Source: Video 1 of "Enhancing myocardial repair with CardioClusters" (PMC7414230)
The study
The authors isolate three non-muscle cell types from human heart tissue, culture them together without a scaffold, and test the product in culture and in a mouse model of heart infarction.

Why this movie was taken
It records the mixed culture over time after seeding. The three populations carry lentiviral fluorescent tags: c-Kit+ cardiac interstitial cells (cCICs) express eGFP (green), mesenchymal stem cells (MSCs) express Neptune (red), and endothelial progenitor cells (EPCs) express mOrange (shown in blue). Colour is overlaid on a transmitted-light image in a single panel. cCICs and MSCs are seeded first; EPCs are added about 24 h later. The standard protocol uses ultra-low attachment round-bottom wells and MSC medium; the paper does not say whether the filmed well was identical. Many frames are repeats (about 246 distinct of 1038). A clock is printed at top left, but its first reading is not legible here, and the frame interval is not stated. Scale bar 50 µm.

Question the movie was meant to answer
How do the three cell types move and position themselves relative to one another over time in shared culture?

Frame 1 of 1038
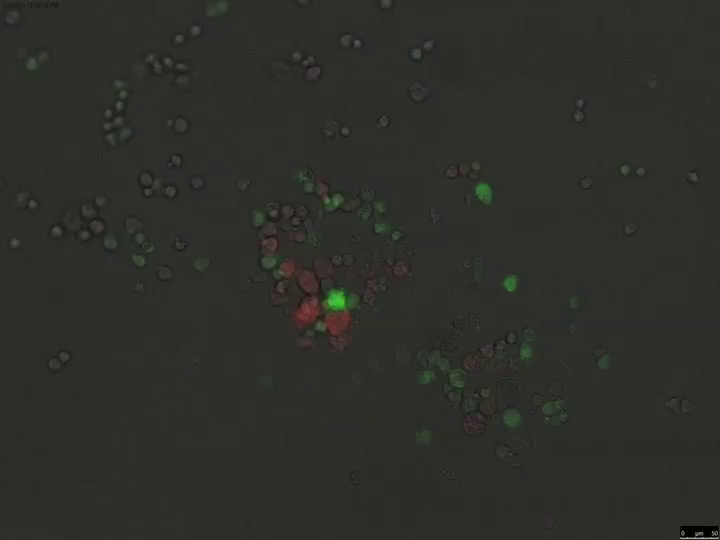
Three non-muscle populations from the human heart are being asked whether they can organise themselves without a scaffold. cCICs carry eGFP, MSCs carry Neptune and EPCs carry mOrange, so each lineage can be followed as it mixes or sorts. In other systems, suspended adherent cells that cannot grip their substrate bind each other instead: cadherins and integrin-bound matrix hold them together, and actomyosin contraction then compacts the group. MSCs are often the contractile, matrix-producing partner, while EPCs can form vessel-like networks. The movie can test who moves, who gathers whom, and where each type settles.

At this point the culture is probably soon after seeding and barely organised. Nearly all cells are still round and unspread, lying singly, in short chains or in two loose, patchy groups. In the denser group, strongly Neptune-positive MSCs touch a bright eGFP-positive cCIC, so the two types are already mixed, but settling or incomplete dissociation could explain that contact as well as active adhesion. No convincing mOrange signal appears, consistent with EPCs not yet having been added. Many cells are dim or apparently unlabelled, probably from uneven lentiviral expression, so their identity is uncertain. Some granular, ragged bodies may be dying cells.

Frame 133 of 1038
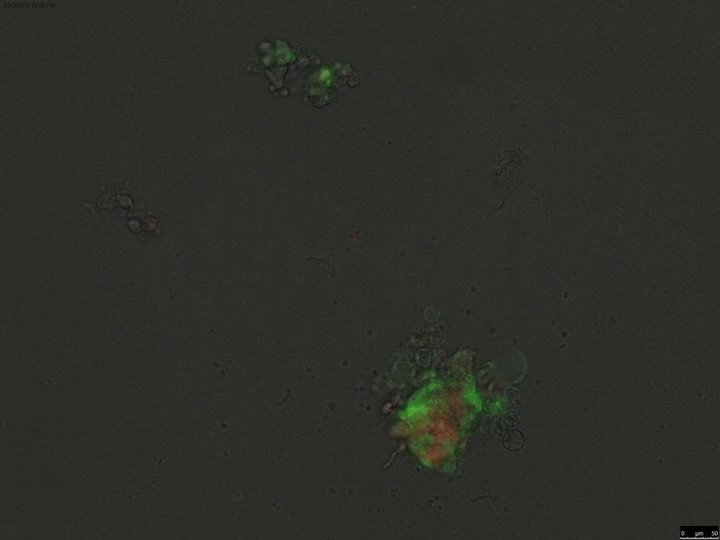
The cCICs and MSCs have moved from loose contact to true compaction. Over about 8.5 hours by the clock, the scattered cells first gathered into a branched strand, perhaps helped by settling down a curved floor. Its arms then drew together, and the joined mass tightened until most cell outlines disappeared, with its footprint shrinking by more than a third. That later shortening and loss of outlines is hard to explain by settling, and probably reflects cadherin adhesion followed by actomyosin contraction.

The two types are also taking different positions: Neptune-positive MSCs, earlier dispersed among cCICs, now concentrate inside, with eGFP-positive cCICs largely around them. Stronger MSC cohesion or contractility could cause this sorting, though a flat projection cannot prove a core and shell. A small satellite with eGFP-positive cells but little Neptune stays loose, hinting that MSCs help drive compaction, although its few cells could also explain it. Late in the interval a second eGFP-positive clump arrived beside it within about 20 minutes, nearly doubling its eGFP area, so satellites are still gathering from outside the view.

Swollen, thin-walled bodies at the margin are probably blebbing or dying cells left out of the aggregate. No mOrange-positive EPCs are evident yet.

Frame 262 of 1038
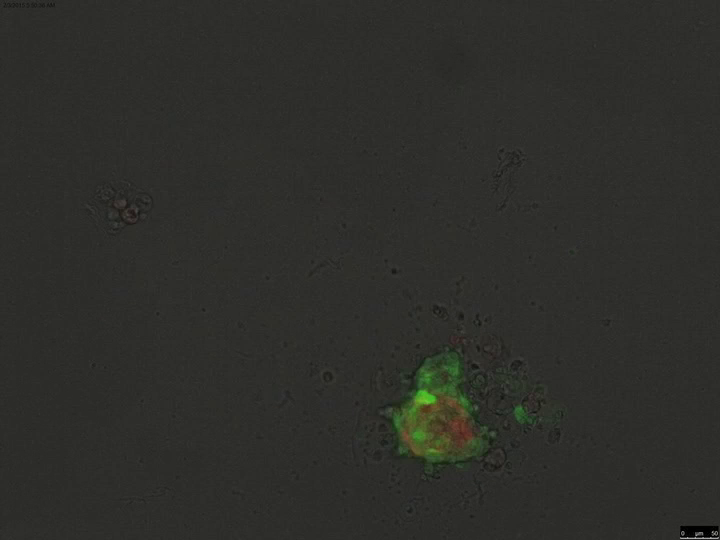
The cCIC-rich satellite has compacted and is now fusing with the main cCIC-MSC aggregate. Its two loose clumps first joined and tightened into a small ball, which then crossed the gap quickly, paused nearby among shed cells, and made contact. A neck still separates the partners, so coalescence is incomplete. In other aggregates, cadherin adhesion widens such contacts and cortical tension then rounds the joined mass.

The fast approach came once the satellite had rounded, without visible protrusions reaching the target. It probably rolled or slid down a curved floor, though convection or traction could contribute; contact alone does not show attraction. Its tightening with little Neptune signal weakens my earlier suggestion that MSCs are needed for compaction.

The main body had smoothed and rounded before contact, keeping its Neptune-positive MSCs largely central and cCICs around them, so that arrangement is persistent. Swollen bodies remain outside, and a distant, nearly eGFP-negative group stayed in place and loose, perhaps because its cells are dying. No mOrange-positive EPCs are evident.

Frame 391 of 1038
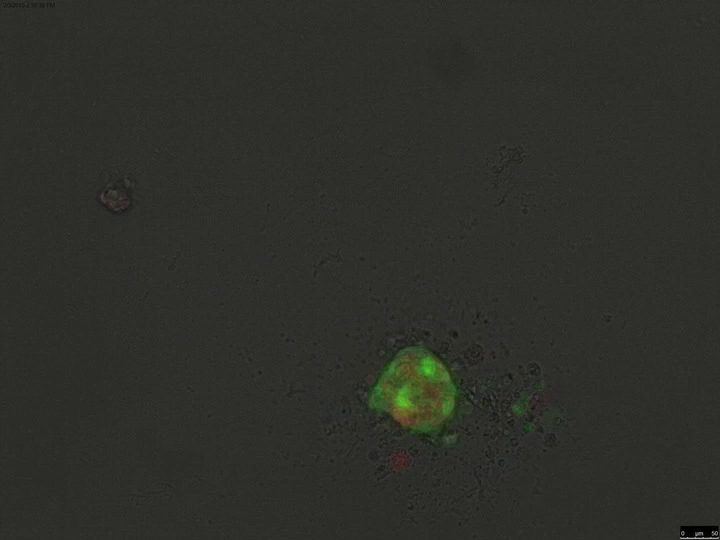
The aggregate has completed fusion: the neck closed and the cCIC-rich satellite was absorbed into a single rounded body within about two and a half hours, with slower changes in outline over the following six. Adhesion widening the contact, with cortical tension minimising surface, would explain this liquid-like coalescence.

Inside, the Neptune-positive MSC domain first lay to one side, with cCICs capping the other, then became separate patches interspersed with eGFP. My earlier description of the central MSC arrangement as persistent was therefore too strong. Cells may be intermixing after fusion, but the aggregate rolling could also bring cCICs over the MSCs in projection.

Several smooth, rounded Neptune-positive bodies appeared just outside the margin within a single 20-minute step after rounding; the one that remains has since become granular. They are probably shed MSCs, at least one of them now dying, although they could have been hidden beneath the aggregate. A short eGFP-positive strand also stretched from the margin and then shortened to a knob, so loosely held cCIC material can be drawn out and pulled back.

The distant group, which I suggested might be dying because it stayed loose, has shrunk into a compact lump, so some cells there may still adhere and contract. No convincing mOrange-positive EPCs are present.

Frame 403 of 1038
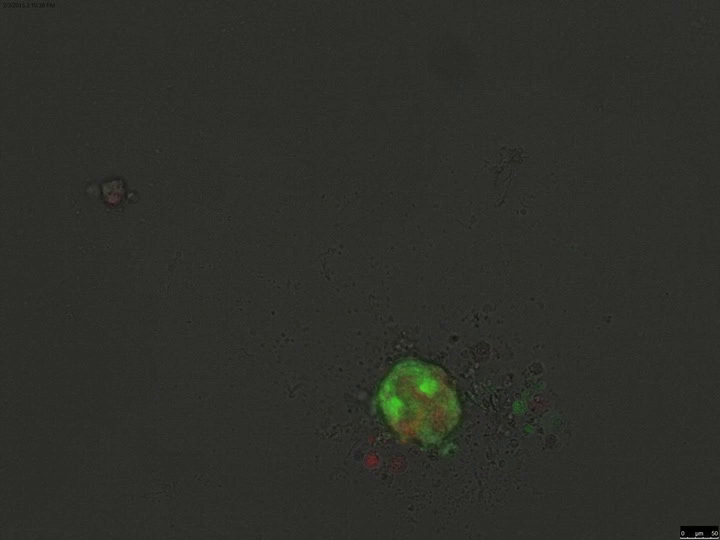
The fused aggregate is still remodelling: over 40 minutes by the clock, a cCIC-rich shoulder on one flank was drawn in, leaving a rounder body, as expected if cortical tension is still minimising surface. Its two brightest eGFP-positive spots swung round together while keeping roughly the same spacing, and the whole body moved nearly 30 µm, then about halfway back, while nearby debris hardly moved. That favours rolling over cells migrating independently, so the new MSC-cCIC pattern need not mean fresh sorting.

A second bright, smooth Neptune-positive body has appeared just outside, beside the granular one. It is probably another MSC coming free, but its source was not seen: the strongest Neptune-positive patch near that margin travelled with the aggregate and is still inside it, so it is not the cell that left. The rolling body could have shed a different cell or uncovered one beneath. The older granular body meanwhile lost about half its Neptune signal, leaving a pale outline, as would happen if a dying MSC were leaking its label.

The distant lump has become more compact, with small rounded bodies at its edge and a clearer Neptune spot, suggesting it contains at least one MSC. No convincing mOrange-positive EPCs are present.

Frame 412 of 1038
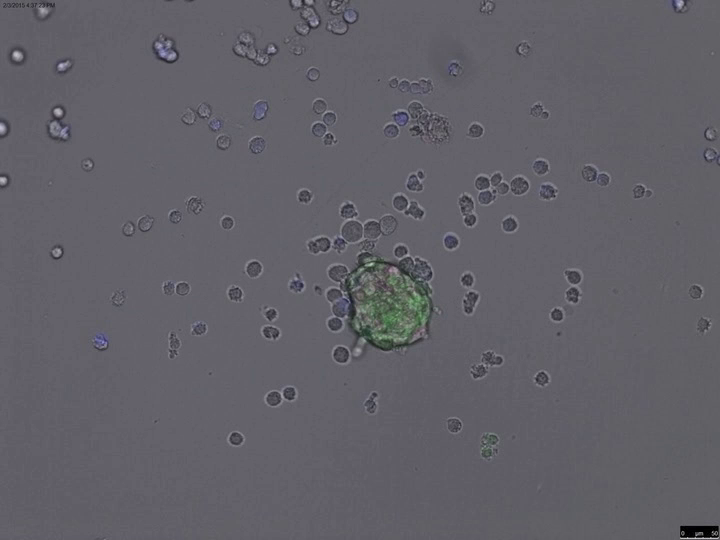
The system has entered its second stage: EPCs have evidently been added to a preformed cCIC-MSC aggregate. Many new round, unspread cells now lie singly or in small clusters, and several carry the first convincing mOrange signal. Most show little or none, so their EPC identity rests mainly on their sudden arrival; weak expression or display settings could explain the dim label. Some have ragged outlines, probably blebbing after detachment or dying.

Several newcomers, including an mOrange-positive cell, already touch the aggregate, mostly along one side. They remain rounded and distinct, suggesting initial contact rather than integration. Settling could have placed them there, so attraction is not shown.

If this is the same aggregate, it survived the addition as one compact body, implying firm cohesion. The debris and Neptune-positive bodies beside it are gone, probably dispersed by handling. The interrupted view and changed contrast mean its altered position, weaker Neptune signal and different eGFP pattern cannot be read as migration, MSC loss or sorting.

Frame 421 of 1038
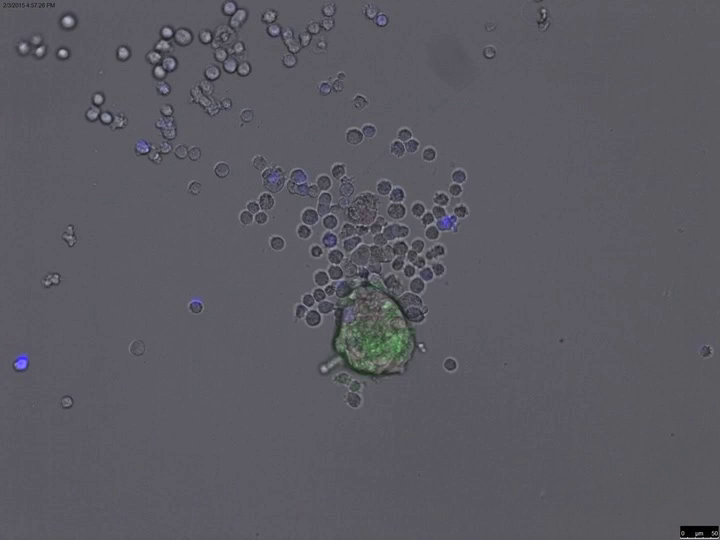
The newly added EPCs are being gathered against the cCIC-MSC aggregate, and at least one may be starting to integrate. In about 20 minutes by the clock, scattered round cells converged into a crowd along one side. Even a loose eGFP-positive clump, probably cCICs, travelled roughly 200 µm to the opposite pole. Such speed in unspread single cells and clumps alike is too fast for typical crawling and favours rolling down a curved floor, perhaps helped by convection. The inward drift therefore does not demonstrate chemoattraction.

Adhesion probably takes over at contact. An mOrange-positive cell that began round on the aggregate's flank flattened along the margin, and mOrange signal now lies within the outline there. Spreading and incorporation would explain this, although the cell could lie above or below. Most other newcomers remain distinct. The aggregate tapered toward the crowd while staying intact, possibly through new adhesive contacts or simply by turning.

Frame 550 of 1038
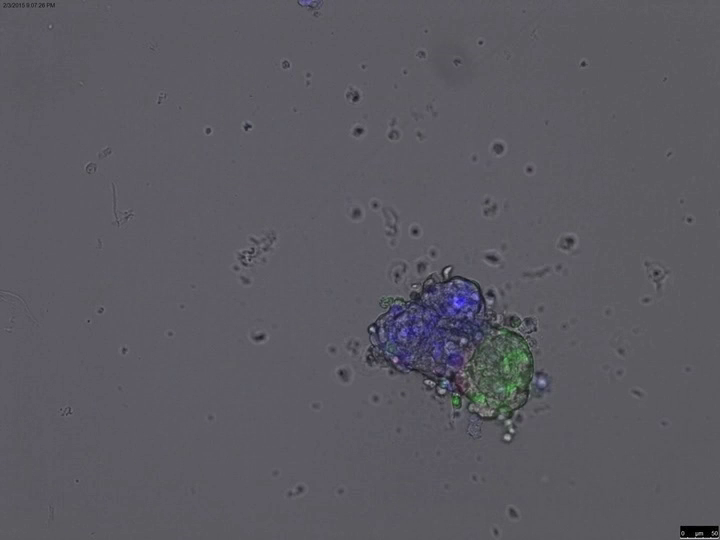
The EPCs have built their own cohesive tissue and docked it onto the cCIC-MSC aggregate, rather than dispersing into it. Over about four hours by the clock, the loose crowd first condensed into a strand anchored to the aggregate. A second EPC clump then probably joined, giving a branched mass whose arms shortened and thickened as cell outlines faded. This repeats the earlier cCIC-MSC compaction, so EPCs probably also combine strong mutual adhesion with contractility. Widespread mOrange signal now supports the newcomers' identity, although stacking cells brightens it.

The narrow bridge has widened into a broad contact, but the mOrange and eGFP domains stay largely separate. My hint of early EPC integration is therefore not borne out as general incorporation. Stronger like-to-like adhesion could hold the boundary, or fusion may simply be young. Neptune-positive MSCs lie near the junction, perhaps bridging it, though rotation could have exposed them. Scattered rounded cells and fragments remain excluded.

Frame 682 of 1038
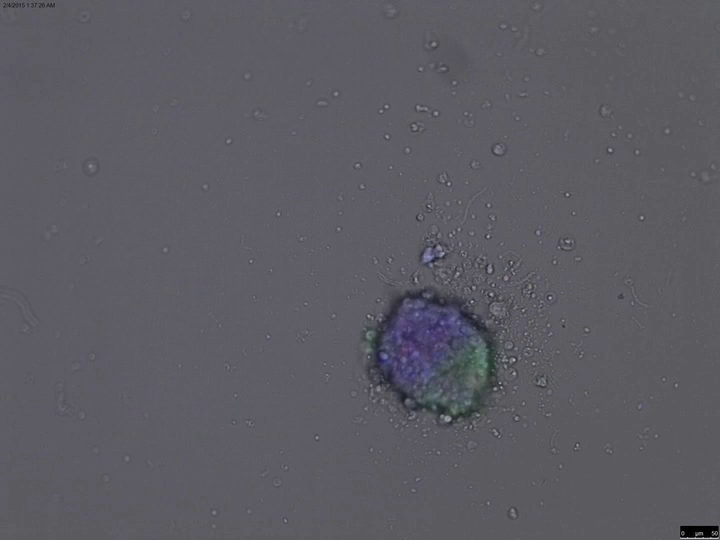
The EPC tissue and the cCIC-MSC aggregate have fused into one compact body without their EPC and cCIC domains fully mixing. Over 4.5 hours by the clock, the EPC lobes merged first and the notch at the junction filled. The resulting egg shape then slowly shortened and rounded, probably through spreading adhesion and actomyosin tension. Much of this shrinkage preceded the focus shift; the smaller footprint could reflect compaction, or rounding up in height.

The eGFP-positive cCIC domain flattened from a ball into a cap against the mOrange-positive EPCs, suggesting partial engulfment, though turning could contribute. The boundary persists, so young fusion alone explains it less well; differential adhesion or slow mixing is likelier. Neptune speckles now extend into the EPC side, possibly showing MSC entry, but overlap and blur prevent proof.

A small mOrange-positive clump has travelled close without docking. Fibrous debris drifted inward too, favouring passive transport over chemoattraction. Rounded cells and fragments still surround the aggregate.

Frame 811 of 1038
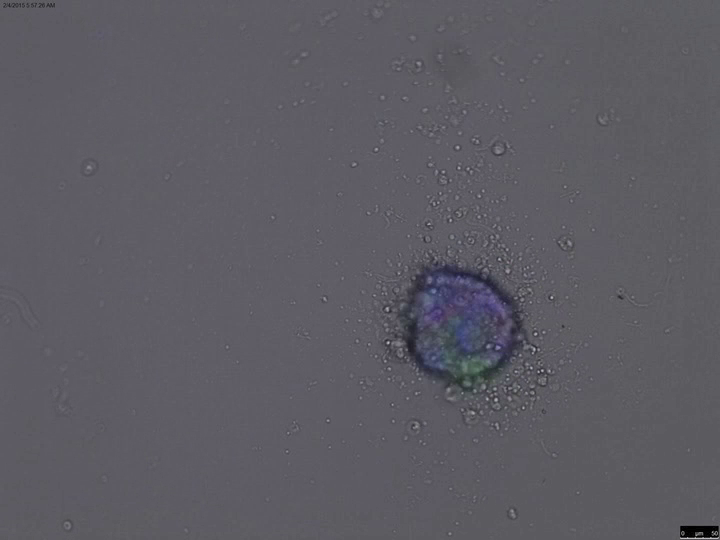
The tissue is now incorporating remaining EPCs and remodelling as one body. The small mOrange-positive clump that had stopped short met the aggregate, sat for about an hour as a bump on its EPC-rich shoulder, then disappeared as a separate body. Adhesion followed by cortical tension would explain this absorption, repeating the earlier satellite fusion, although rotation could have hidden it.

The straight EPC-cCIC boundary has broken down over 4 h 20 min by the clock. eGFP-positive cCICs first spread along one margin, then narrowed to a small cap, while about half of the eGFP-positive area came to overlap mOrange. My reading of the boundary as persistent was therefore too strong. EPCs may be spreading around the cCICs or mixing with them, but the cap's late shift along the margin suggests that turning contributes. Total eGFP signal also fell by about a quarter while mOrange hardly changed, so part of the apparent narrowing may be cCICs dimming, dying or becoming buried rather than moving. Neptune-positive MSC patches remain scattered and faint.

The outline became angular and lopsided before partly rounding again, and the footprint shrank by only about another tenth, so contraction or turning continues with slower compaction. Swollen bodies gathered beside the cCIC cap are probably excluded or dying cells.

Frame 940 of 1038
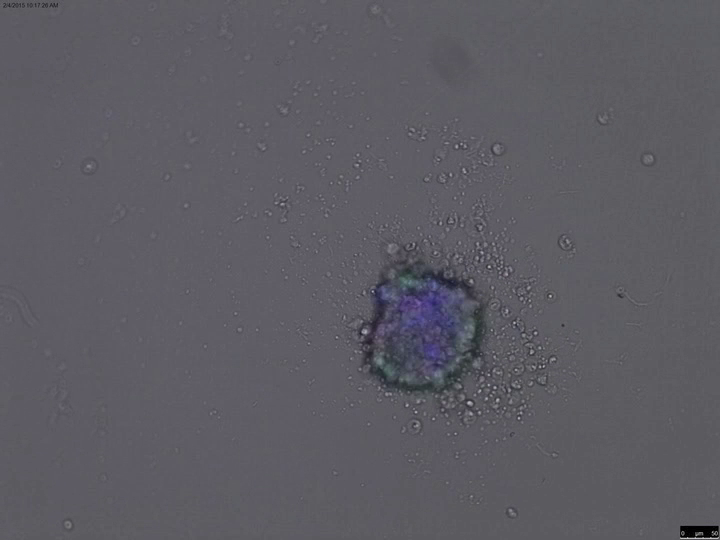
The tissue appears to be changing its arrangement again, with cCICs now mostly peripheral and EPCs central. Over 4 h 20 min by the clock, the eGFP-positive cap first broadened and eGFP also showed faintly over the interior. From mid-interval, eGFP extended along the adjoining flank, then appeared at the opposite pole, leaving a patchy rim around concentrated mOrange signal with Neptune-positive MSC patches. My suggestion that EPCs were spreading around the cCICs now looks less likely. Weaker cCIC cohesion could favour an outer position, but rolling could also present the cap differently, and a projection cannot prove a complete shell. eGFP signal fell by roughly another third while mOrange held steady, so the rim may partly be the cCICs that remain visible after others dimmed, died or became buried.

The aggregate rounded up, briefly drew to a point at its cCIC-rich end, then became squarer with a knobbly margin, at nearly constant size. Uneven cortical contraction or cells rounding at the surface could explain this. Its late shift of roughly 25 µm left much of the debris behind, so it moved as one cohesive body, probably by rolling or traction. Swollen, probably excluded or dying cells cluster at the newly eGFP-positive pole.

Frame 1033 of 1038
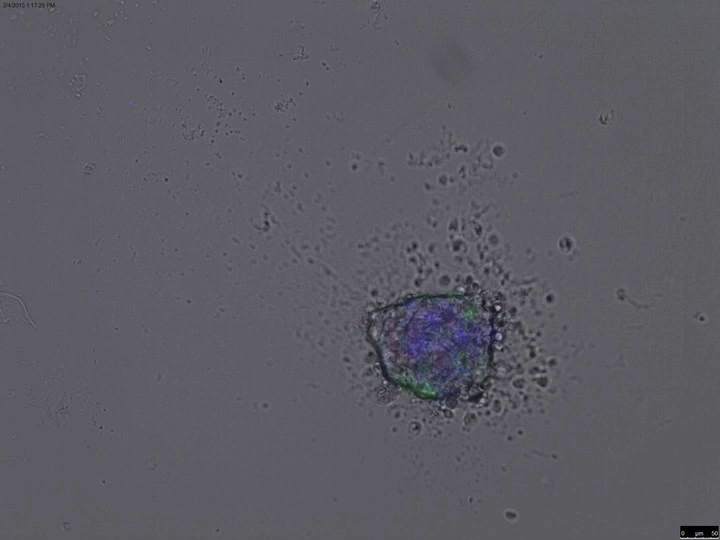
The tissue now behaves as one cohesive body that rocks and changes shape without becoming more compact. Over three hours by the clock, it rounded from a square into an oval, then bulged at one end. The bulge swung around the body and partly back, and a refractile cell at the margin, probably the same one throughout, swung with it. This favours the whole aggregate turning, perhaps driven by uneven traction or contraction, over cells migrating independently inside it. The bulge then drew into a blunt point at nearly constant aggregate size, as local actomyosin tension could produce.

mOrange-positive EPCs remain concentrated centrally, with small Neptune-positive MSC patches among and beside them. eGFP-positive cCICs now form separate marginal patches plus some interior spots, and the pointed end has little eGFP or mOrange. The cCIC rim I described is therefore incomplete, so peripheral bias is safer than a shell. The late sharpening of margin and labels reflects a focus change, not tightening or brighter expression. Rounded, probably excluded cells still ring the tissue.

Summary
Cardiac cCICs and MSCs, and later EPCs, assemble into one tissue in steps over about two days: cells gather, adhere, compact and fuse. Cadherin adhesion and actomyosin tension probably drive this, but neither was imaged.

At about 12:30 PM on the first day (frame 1, inferred; the next reading is 12:50 PM) the cCICs and MSCs are round and scattered. By 9:10 PM (frame 133) they have condensed into a compact mass. A cCIC-rich satellite has made contact by 5:50 AM (frame 262); its neck closes within about 2.5 hours, and one body remains by 2:30 PM (frame 391). Recording breaks after 3:10 PM, and EPCs are present by 4:37 PM (frame 412), about 28 hours after the start. They crowd against the aggregate by 4:57 PM (frame 421), condense with one another and form a broad contact by about 9 PM. By 1:37 AM (frame 682) the parts form one body with distinct EPC and cCIC domains. That boundary breaks down by about 6 AM, and peripheral cCIC patches appear by about 10:15 AM. By 1:17 PM (frame 1033), about 20 hours after EPC arrival, the tissue turns and changes shape without further compaction.

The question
The movie answers partly. It clearly shows the collective movements: cCICs and MSCs aggregate first (frames 1–391), then EPCs gather, condense and join as a group (412–682). Much of the long-distance approach looks passive: the satellite crossed about 280 µm in 20 minutes, so chemoattraction is not shown.

Final positions are less certain. EPCs end mostly central, cCICs mostly in marginal patches, and MSCs in small patches among and beside the EPCs (940–1033). In the companion movie, where MSCs are added last, the remaining eGFP also ends mostly near the margin, which supports a peripheral bias. However, eGFP in the tissue fell by more than half between frames 550 and 1033, while mOrange stayed nearly level after frame 682. The marginal patches may therefore be only the cCICs still visible. Whole-body turning and projection add further doubt. The movie cannot establish a core and shell, or individual migration inside the aggregate.

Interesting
1. EPCs condensed with one another before fusing, then kept a boundary with cCICs for hours. Arrival order now looks a likelier cause than EPC-specific adhesion: in the companion movie, late-added MSCs likewise clumped and docked as lobes, while the cCICs and EPCs seeded together formed one mixed aggregate. Self-condensing EPCs still contrast with a report that endothelial cells from umbilical vein do not aggregate alone (PMC6189739). Adding a second, differently labelled batch of the same cell type, with and without cadherin blockade, would separate the two causes.

2. A cCIC-rich satellite with little Neptune signal compacted before fusing, after a second eGFP-positive clump joined it. cCICs may therefore compact without MSCs, but dim MSCs could be present; my confidence is moderate. cCIC-only cultures, with and without myosin inhibition, would test this.

3. Rounded cells and debris persisted around the aggregate, and smooth Neptune-positive bodies appeared outside it after fusion. One probably turned granular over about two hours, then lost about half its Neptune signal within 20 minutes, suggesting that it died after leaving. The tissue may expel dying or weakly adherent cells, including MSCs. Exclusion is fairly secure; MSC shedding is tentative because rolling could uncover hidden cells. Viability and caspase dyes with three-dimensional tracking could distinguish death before exclusion from death afterwards.

